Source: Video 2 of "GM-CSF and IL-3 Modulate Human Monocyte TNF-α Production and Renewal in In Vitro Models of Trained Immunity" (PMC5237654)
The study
The authors isolate CD14+ monocytes from the blood of healthy donors, expose them for 16-18 h to a priming stimulus (GM-CSF, IL-3, M-CSF or LPS), wash it out, rest the cells in complete medium until day 7, and then test their response to LPS. This is their long-term in vitro model of trained immunity.

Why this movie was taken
It is one of four matching movies, one per priming stimulus; this one should be IL-3 (5 ng/mL). Single field, one panel, 20x objective, label-free digital phase contrast: no fluorescent marker, cells appear bright on a dark background. Images were taken every 60 min from day 1 to day 7, at 37°C and 5% CO2. No clock or scale bar is visible; the exact time of each movie frame, and whether the first precedes the wash, are unsure.

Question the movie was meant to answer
How do the number, shape and coverage of the cells behave over the days of culture after this priming?

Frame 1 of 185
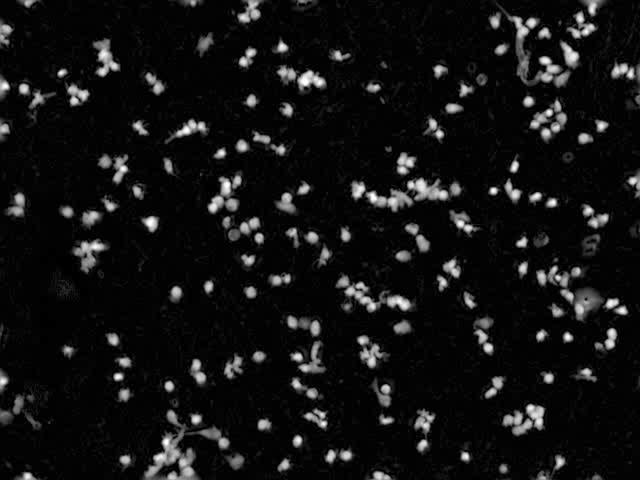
These are human blood monocytes, cells that mostly do not divide, although a minority can proliferate under colony-stimulating factors (PMC2688256), and that die by apoptosis within a day or two unless a growth factor sustains them. If this is the IL-3 movie, the cytokine binds CD123 paired with the common beta chain it shares with the GM-CSF receptor. In other work this drives JAK2-STAT5 signalling (PMC11208316), which supports survival and growth and pushes monocytes toward macrophages or dendritic-like cells. The experiment asks whether a pulse of under a day, then washed away, leaves a lasting program: whether the cells persist, multiply, spread and enlarge by day 7 without the cytokine.

At the start the population still looks monocyte-like. Most cells are compact and rounded, and bright because phase contrast reports their optical thickness, so they have hardly flattened onto the plate. Many sit in small clumps and short chains, which could reflect integrin-based contact, migration toward one another or simply how they settled. Some have short protrusions, and a few are already stretched into long, thin bodies, so adhesion and polarisation have begun unevenly. A few dimmer discs and rings may be dying cells or other blood cells. About 240 cells cover roughly a sixth of the field, leaving ample room for spreading; one frame cannot show whether cells are being lost.

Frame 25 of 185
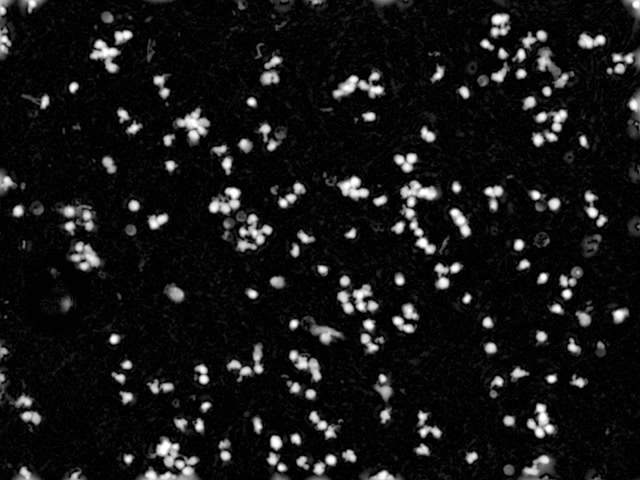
The monocytes are surviving and moving over roughly the first day, but they are not yet maturing into spread macrophages. Their number looks broadly similar, with no obvious wave of loss. Most stay compact and optically thick, so little of their volume has been flattened onto the substrate.

Their contacts keep changing: groups gather into rosettes, and the long central chain loosens and regroups. This suggests weak, reversible adhesion combined with short-range crawling, probably integrin- and actin-driven, although some cells may simply drift. The few long, thin cells seen at the start have gone from those places, so I correct the earlier reading: their elongation was transient or those cells moved off, and did not herald general spreading.

A few dim discs appear or persist beside bright cells, notably in the centre-left cluster. They have low optical thickness and are probably swollen or membrane-leaky dying cells, so some death may accompany the overall persistence. Without an unprimed control, that persistence cannot be credited to IL-3.

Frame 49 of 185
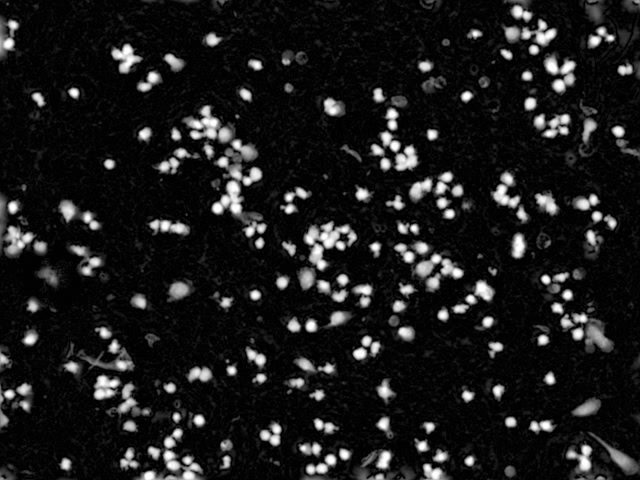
A minority of the monocytes are now beginning to spread and probably enlarge, while most remain compact and optically thick, and at the end of the interval the population starts to grow. The count stays level, near 245, and then reaches about 290 in the last picture, with covered area rising from 17 to 21%. Division, late settling or arrival from outside the field could each add cells; no mitosis is resolved.

Broader, dimmer cell bodies sit in and beside the clusters, and a few large spindle or tapered cells have appeared near the lower right edge. Lower left, a thin branched cell lies almost flat. Dimming with widening fits actin-driven flattening on integrin adhesions, and the bulkier bodies may also have gained volume, as in early macrophage differentiation. Swelling, fusion or arrival from outside the field could explain some of them.

The compact cells keep crawling and exchanging partners: chains form across the centre, then break up as cells gather into tighter groups. Each picture is held for several frames, so stillness between changes is not a pause in motility. Dim discs persist, probably dying cells. Survival is therefore widespread but maturation uneven, perhaps because the monocytes differ in receptor level or local contact.

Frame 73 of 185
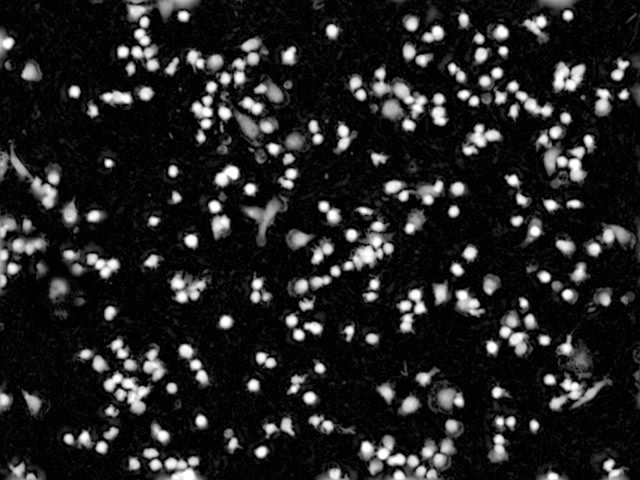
More of the monocytes are now becoming large, macrophage-like cells, though compact cells still dominate. Broad, dimmer bodies are scattered across the field, and some, such as the large cell near the bottom right of centre, have a thick middle ringed by a thin, ruffled margin. That form fits a lamella pushed outward by branched actin around the nucleus and is typical of early macrophages, although fusion or swelling is not excluded.

Shape remains highly plastic: a long cell at the right edge stretches and is gone from that place soon after, and the three-armed cell near the centre appears late. Elongation is therefore probably a migratory posture rather than a settled fate.

Small cells briefly pack around larger ones in the centre, then loosen into a row, so adhesion stays reversible. The population itself is growing: the count goes from about 290 to about 325, and covered area from 21 to 28%. Proliferation of a responsive minority would fit, although immigration or settling is not excluded and no division is resolved. A pair of dim rings at upper left stays put for much of the interval while its neighbours move, supporting the view that such cells are dead.

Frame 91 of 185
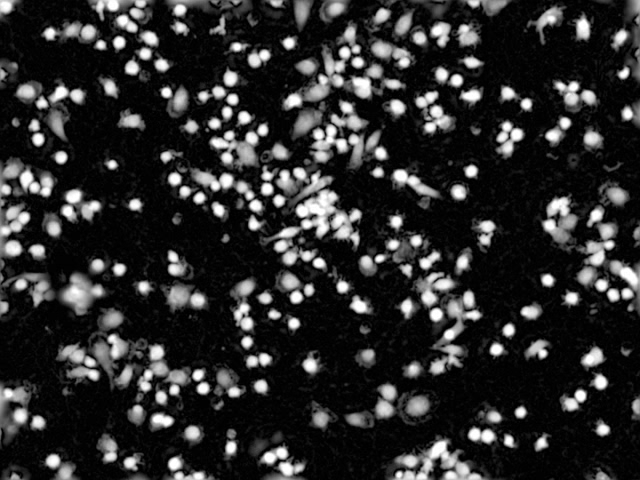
The shift toward macrophage-like cells is gathering pace: large, dimmer bodies are now common, especially around the upper centre and lower left, although small, thick cells still form the majority. The big round cell at lower right of centre shows that this state can be stable. It keeps its broad body and thin margin and barely moves while small neighbours come and go, probably because wide, firm adhesion limits crawling.

More large cells are also spindle-shaped. The three-armed cell breaks up early into separate bodies, so it was probably overlapping cells. Tapered cells then hold their elongated form longer than those seen before, suggesting sustained polarity, although this does not identify a cell type.

Late in the interval, small and spindle cells gather quickly into a dense central group. Adhesion, chemokine attraction or drift could cause this. Total number rises as well, from about 325 to 350, which is nearly half as many again as at the start, and covered area goes from 28 to 36%. The culture therefore gains cells while their form changes; division could supply them, but none is resolved.

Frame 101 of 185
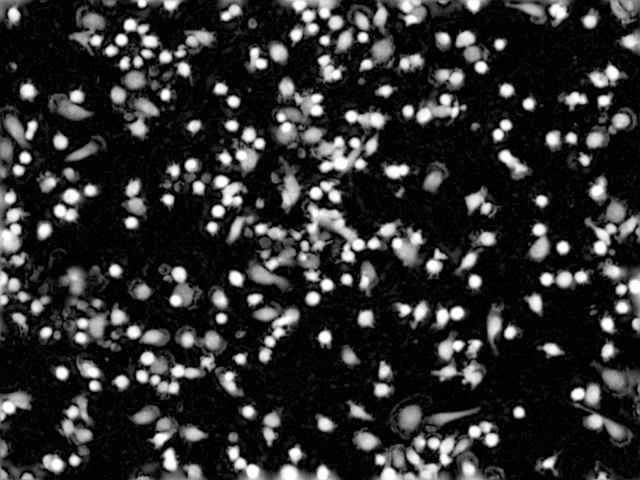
The monocyte-derived cells are redistributing and polarising while their shift toward macrophage-like form continues. The dense central group stays packed for the first half of the interval and then opens into smaller clusters, so even tight aggregation is reversible. The raised clump at left also breaks down, earlier.

Dim, small discs lie where both groups loosened. They are probably dying cells that have lost optical mass, perhaps uncovered as neighbours crawled off, although thin living cells are possible. Death may be rising locally, yet total number shows no clear fall.

More large cells are tapered, with a broad front margin and a thin tail, as at lower right. This fits actin-driven protrusion at the front with slow tail release, typical of crawling. Two tapered cells at upper left touch end to end and then separate, and a linked chain at lower right breaks apart, so these contacts are transient. The broad cell at lower right of centre remains nearly anchored, its thin margin intact, so stable spreading and active migration coexist.

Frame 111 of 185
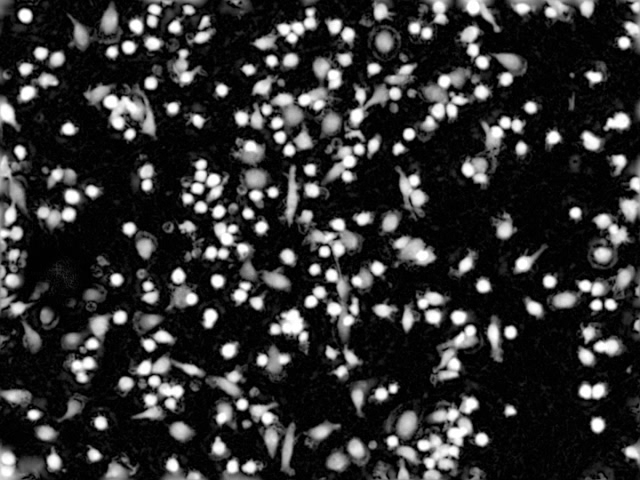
The monocyte-derived cells are now polarising more strongly while still exchanging neighbours. At the centre, one broad cell narrows into a spindle and then lengthens almost in place, which suggests adhesion at both ends with contractile tension between them rather than fast crawling. Nearby, long thin cells or processes bridge the dense group and the cluster below it, and the group then partly opens again. These could be retraction tails or migrating bodies; the label-free signal cannot tell overlapping cells apart.

Stable spreading is also advancing: a round cell near the top, right of centre, keeps its position and gains a thin margin, like the anchored cell at lower right of centre. That older cell stays put as its tapered neighbour leaves.

Most dim discs at the centre are no longer visible. Covering, detachment or uptake by macrophages could explain this, so the earlier hint of rising local death is not strengthened. Cells have thinned out at lower right, but overall number shows no clear fall.

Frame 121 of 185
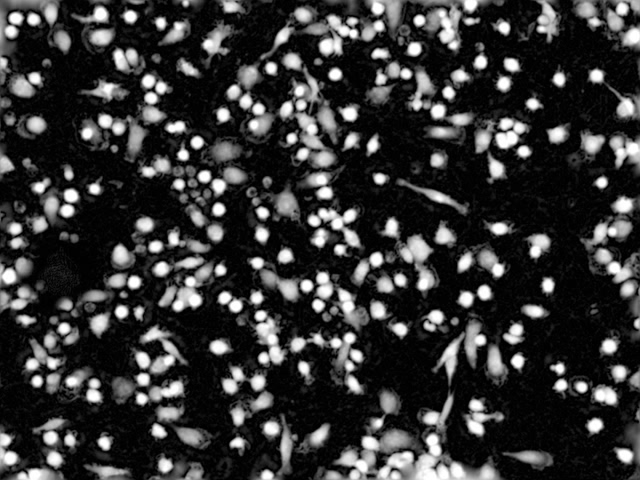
Some of the small monocytes are now probably dying where they stand, while their neighbours go on enlarging and polarising. Left of centre, a rosette of thick cells loosens, and by the end about eight dim small discs lie among the survivors there. Only a few were visible midway, so the loss of optical mass seems to accelerate late, as expected of membrane-leaky cells. Uncovering or gathering of older remains is possible. This revives the hint of local death I set aside last time, yet the overall count still rises, from about 370 to 390, so cells are added faster than they disappear.

The central spindle is replaced by a broad, dim cell at nearly the same place, perhaps the same cell recoiling after one end released. Right of centre, another cell stretches into a thin bipolar form and holds it, and spindles lengthen and line up below. The margined cell near the top has moved or changed form, so my reading of stable spreading was premature; a ringed cell at the right edge stays put.

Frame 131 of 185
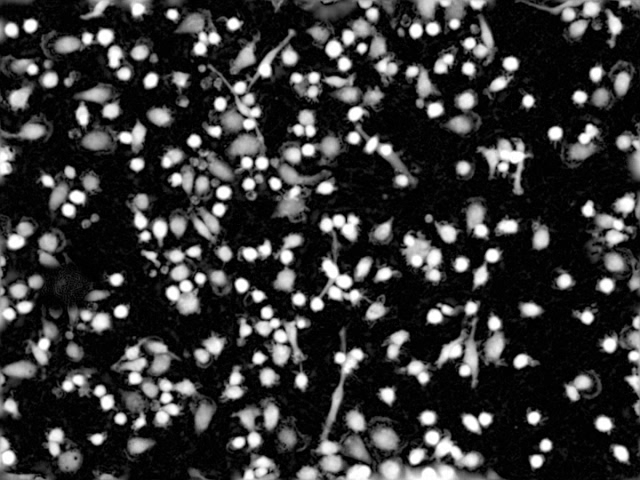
The larger monocyte-derived cells are now extending into very long, thin shapes, and small, thick cells line up along them. Below the centre, a short spindle seen midway becomes a much longer process with small cells sitting on it, and similar bars appear at the centre and upper right. The small cells may be adhering to or crawling along these bodies, although chance overlap is possible.

Elongated does not mean mobile: the trio of spindles at lower right holds nearly the same place throughout, suggesting firm adhesion. The broad cell at the centre also stays put with a ruffled edge, so its spread form has outlasted the spindle it replaced.

In the dying rosette left of centre, dim discs become fewer as large, tapered cells occupy the spot. Engulfment of dead cells would fit their macrophage-like form, but covering or displacement is equally possible, since no uptake is resolved. Overall number shows no clear fall, and many small, compact cells remain.

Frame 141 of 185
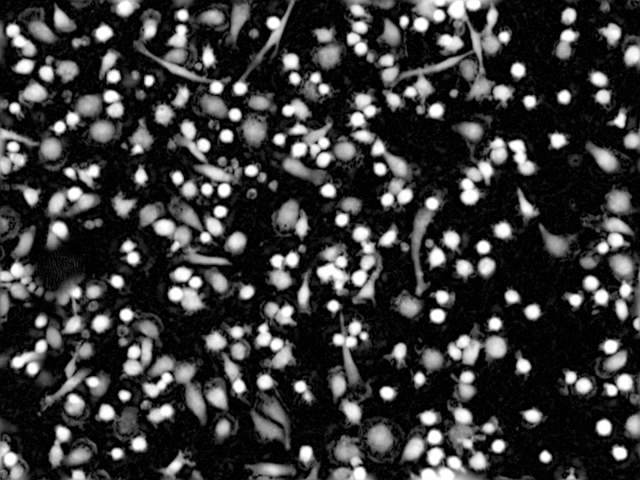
The elongated monocyte-derived cells are now actively remodelling, and long, thin bodies are becoming more common, especially across the upper field. Below the centre, the long cell seems to reverse polarity: its thick body lies toward its upper end midway and at its lower end later, leaving a thin tail each time. That fits actomyosin contraction moving the cell's bulk between two adhesive ends, though a second cell could have taken its place. Small cells sit along it throughout, which favours adhesion over chance overlap.

Right of centre, a broad, ruffled cell is replaced by a thick bar, then a longer curved body, probably the same cell polarising. The trio of spindles at lower right breaks up: one member lengthens before it is lost, while the rightmost rounds up but keeps its place. Firm anchoring therefore held for that cell but not for the whole group.

Other cells stay spread: the broad central cell becomes rounder and smoother in place, and the margined cell near the bottom persists. Compact cells remain numerous and total number edges up, from about 380 to 400, so differentiation is still uneven.

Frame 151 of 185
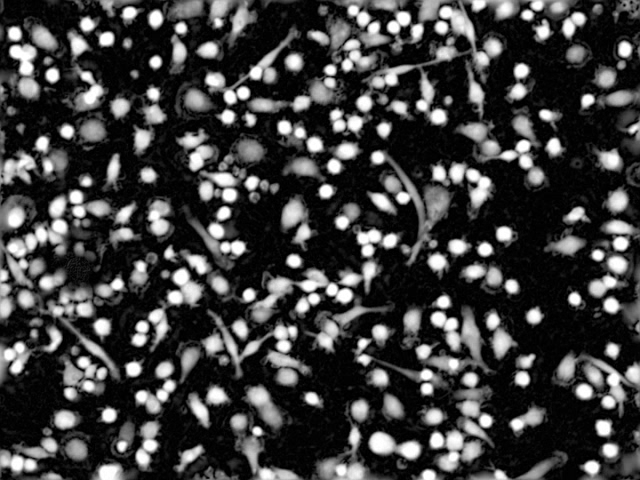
The larger monocyte-derived cells are now polarising and stretching across the lower field too, while small, thick cells remain numerous and overall number creeps up, from about 400 to 420. Right of centre, the curved cell's bulk shifts into a broad, dim front at its upper end, trailing a narrow tail. A second spindle then extends down alongside it, perhaps using its neighbour as a guide, though chance overlap is possible.

The long cell below the centre is lost. A tapered body with its thick end uppermost lies just left of its place midway, and a curved spindle just right of it; either could be the same cell, so net travel is not shown. Long bodies in the upper field largely hold position, so elongation accompanies both anchoring and migration.

The broad central cell stays put but narrows slightly. Near the bottom, the margined cell narrows, then loses its rim and thickens where it stands, ending in contact with a thick neighbour. That neighbour was already a separate cell before, so the two are not fresh daughters. Retraction of the lamella or rounding before mitosis would both fit; no division is resolved.

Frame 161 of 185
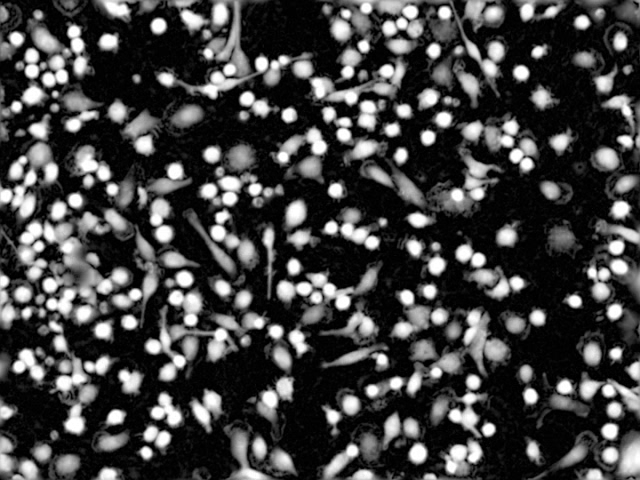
The monocyte-derived cells keep differentiating unevenly, and those that have enlarged are dividing between two behaviours, flat spreading and elongation. Toward the right edge more rounded cells now carry a thin, ruffled margin, and one has become very dim and therefore thin, as expected of actin-driven spreading. On the left, tapered cells with broad fronts and narrow tails become more common by the end, which suggests migratory polarity.

Right of centre, the broad-fronted cell loses its tail and flattens into a ragged form, probably by releasing its rear adhesion. The spindle beside it shortens and gives way to two tapered bodies, so any guidance by its neighbour was brief. Other long cells persist: one left of centre holds its place, while a longer process in the upper field gathers small cells along it.

Near the bottom, the thickened member of the touching pair is replaced in place by one flat, dim cell, and its thick neighbour stays. A cell that rounded and spread again would explain this; a division between pictures is possible, but no sister cell can be identified. Compact cells remain numerous, yet they are now about 1.7 times as wide as at the start, so they too have grown. Total number holds near 420.

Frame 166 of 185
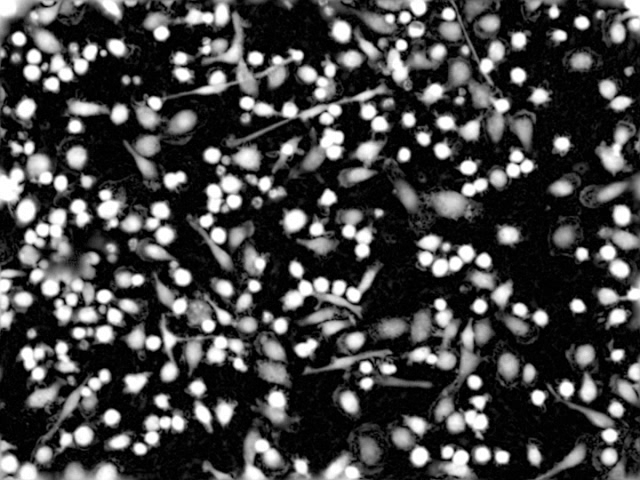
The larger monocyte-derived cells are extending further, while flat spreading proves reversible. In the upper field a tapered cell is replaced by a much longer, thin body with small cells along it, probably the same cell stretched between adhesive ends, although end-to-end overlap is possible. New long spindles also lie at lower left and below the centre, yet the one left of centre keeps its place.

Right of centre, the ragged cell regains a thick, oval body with a frayed margin on one side, so its flattening was a passing phase of crawling. The very dim cell toward the right edge also thickens in the middle while keeping its thin margin, suggesting that its volume is being redistributed rather than lost.

A flat, mottled cell appears left of and below the centre. Vesicle-rich macrophage cytoplasm would fit, as would a degenerating cell. Compact cells remain numerous and still regroup, with no clear fall in number.

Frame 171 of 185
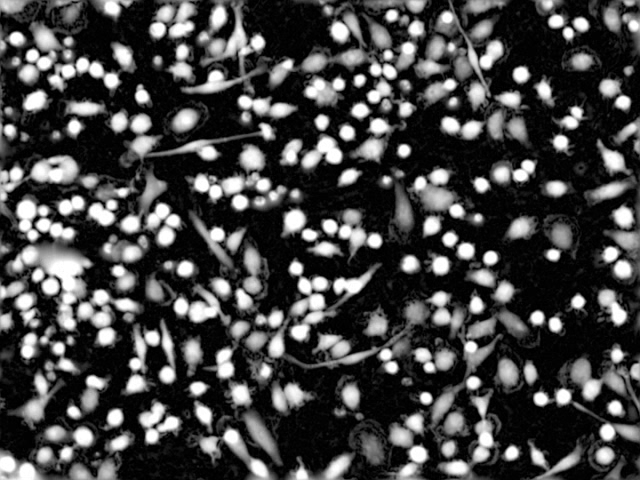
The larger monocyte-derived cells keep remodelling without settling into one shape, while a few remain firmly attached. Below the centre, two separate bars give way to one very long, curved cell with a thicker middle and fine tapering ends. One cell probably stretched between adhesions as its neighbour moved off, though end-to-end fusion or overlap is possible. Just above, a short rod becomes a longer tapered body, still contacted by small cells. The interval holds a single change of picture, so these changes cannot be ordered.

Spreading continues alongside: an oval cell at upper left, which already had fragments of a thin margin, is now ringed by it almost completely, probably as its lamella extends around the body. The margined cells near the right edge and the bottom keep their places. The mottled cell is no longer recognisable, leaving its fate open. At left, the blurred clump becomes brighter, but it lies over a mottled patch that has marked the plate since the first frame, so stacked cells cannot be separated from a local optical effect.

Compact cells break up their row right of centre and regroup; their number shows no clear fall.

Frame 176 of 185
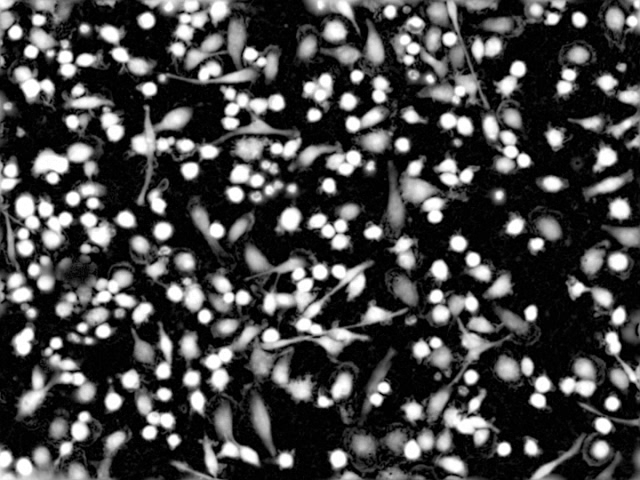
The enlarged monocyte-derived cells keep switching between spread, tapered and elongated forms, so none of these looks like a fixed end state. At upper left, the oval cell with the thin margin is replaced nearly in place by a tapered cell without one, probably because the lamella retracted as the cell polarised. Beside it, the long cell gives way to a shorter, arched cell with a thick middle, lying a little further along the same line; this is probably the same cell after it released one end and contracted. A second long cell, fringed by fine filaments that could be retraction fibres or filopodia, stands almost at right angles to it. It covers the place of the flat cell seen there before and may be that cell, stretched.

Below the centre, the very long curved cell now resolves into at least two overlapping tapered bodies, so my reading of a single stretched cell is weakened. The blurred clump at left is reduced to a dim patch, so whatever brightened it was temporary.

Margined cells at right and near the bottom persist. The small, probably dying cells left of centre, until now dim and ringed, become bright-centred with a faint halo, as expected if they lift above the focal plane. Compact cells stay numerous without a clear fall.

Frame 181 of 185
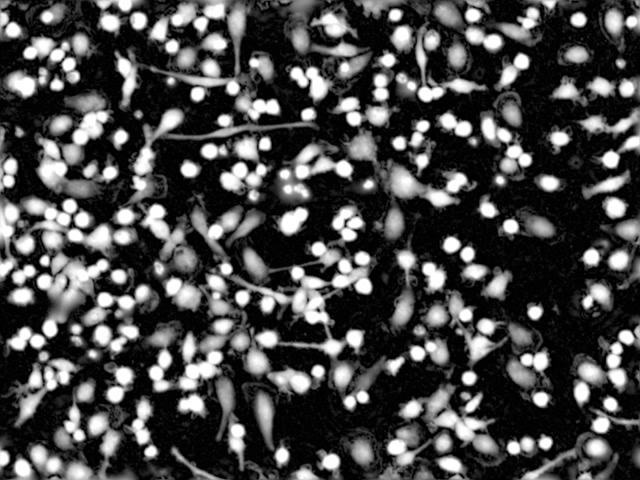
The enlarged monocyte-derived cells are trading flat margins for tapered, process-bearing forms again, and some lengthen sharply. In the upper left, the arched cell with a thick middle becomes a thinner, straighter body nearly twice as long, now reaching the tail of the pear-shaped cell. That fits volume drawn out between adhesive ends, though joined or overlapping tails could mimic it. The fringed cell beside it is no longer recognisable; compact cells now line its place, while the pear-shaped cell stays put.

Right of centre, a margined cell is replaced by a teardrop with a thin upper process, and another toward the right edge loses most of its rim and tapers, probably by retracting its lamella. Other margined cells persist near the bottom.

At left, broad overlapping cells occupy the dim patch, probably having crawled in. Left of centre, several of the small, bright-centred bodies gather within a broader haze. Detachment of dying cells out of the focal plane would explain the growing halo; degeneration or engulfment is possible. Compact cells remain numerous, and total number holds at roughly 410-420 with more than half of the field now covered, against about 240 cells and a sixth of the field at the start.

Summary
Blood monocytes need survival signals; in other work, IL-3 acts through CD123 and the common beta chain and supports survival, growth and differentiation (PMC11208316). The 185 frames hold only 37 different pictures, so if they span days 1-7 evenly they lie about 4 h apart.

Until about day 2.4 (frame 42) some 240-250 mostly small, clumped monocytes crawl and exchange neighbours, their number level. Then the population grows: about 290 cells at frame 49, 350 at frame 91 (near day 4) and 420 by frame 151 (near day 6), where it levels off. Larger, flatter, macrophage-like cells accumulate over the same days, and from about day 5 (frame 131) very long, tapered and process-bearing cells become prominent. Individual shapes stay reversible, probably through actin protrusion, contraction and adhesion release. Compact cells persist but also grow, to about 1.7 times their starting width. Suspected deaths stay local. The blurred left clump lies over a patch visible since frame 1, so piling of cells there is unproven.

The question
Number rises about 1.7-fold, with some uncertainty where long cells overlap. The field does not shift and all four quadrants gain cells, so a moved field cannot explain it. Proliferation of some monocytes is the likeliest source, since settling should end early; immigration is not excluded, and mitosis would mostly fall between pictures. Shape diversifies from compact (frame 1) to broad and margined (frame 91), then long and tapered cells (frames 131-181). Coverage rises from about 16% to 36% at frame 91 and 56% at frame 181, through both more and larger cells, leaving most bare substrate at right.

The companion fields, identified by file order, sharpen this. The GM-CSF field gains cells similarly (about 240 to 410). The M-CSF field starts sparser and does not gain (about 150 to 145), although its cells enlarge and spread. The LPS field declines (about 255 to 200), hardly spreads and contains many small, dim, ringed discs. Growth thus goes with the two cytokines that share the common beta chain. Single fields without unprimed cells cannot prove that IL-3 caused it, nor do they test the LPS response of primed cells.

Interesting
1. Number rises only after more than a day. A minority of monocytes can proliferate under colony-stimulating factors (PMC2688256), so the delay may be their entry into the cell cycle. Confidence is high for the rise and moderate for division. Label with CFSE and EdU, image every 10 minutes, and block the common beta chain after the wash to test whether the cells now make their own growth factor.

2. Compact cells persist beside enlarged ones (frames 91-181). By frame 153 even the small end of the compact cells is wider than the large end at frame 1, so most are growing, which argues against inert lymphocyte contamination. They may be younger or newly divided monocytes, or poorly responsive ones. I am confident of the growth, but unsure of identity. Stain for CD14, CD3, CD19 and Ki67, and sort by CD123 before priming.

3. Cells seem to switch between spread and elongated forms: the central spindle gave way to a broad cell near frame 116, and a margined cell rounded up near frame 151 and was replaced in place by a flat one by frame 156. Shape may therefore be a motility state rather than a subtype. Confidence is moderate for the population but lower for individual cells, given pictures about 4 h apart. Track sparse, nuclear-labelled cells, inhibit ROCK or Arp2/3, and compare transcriptomes of cells classified by shape history.

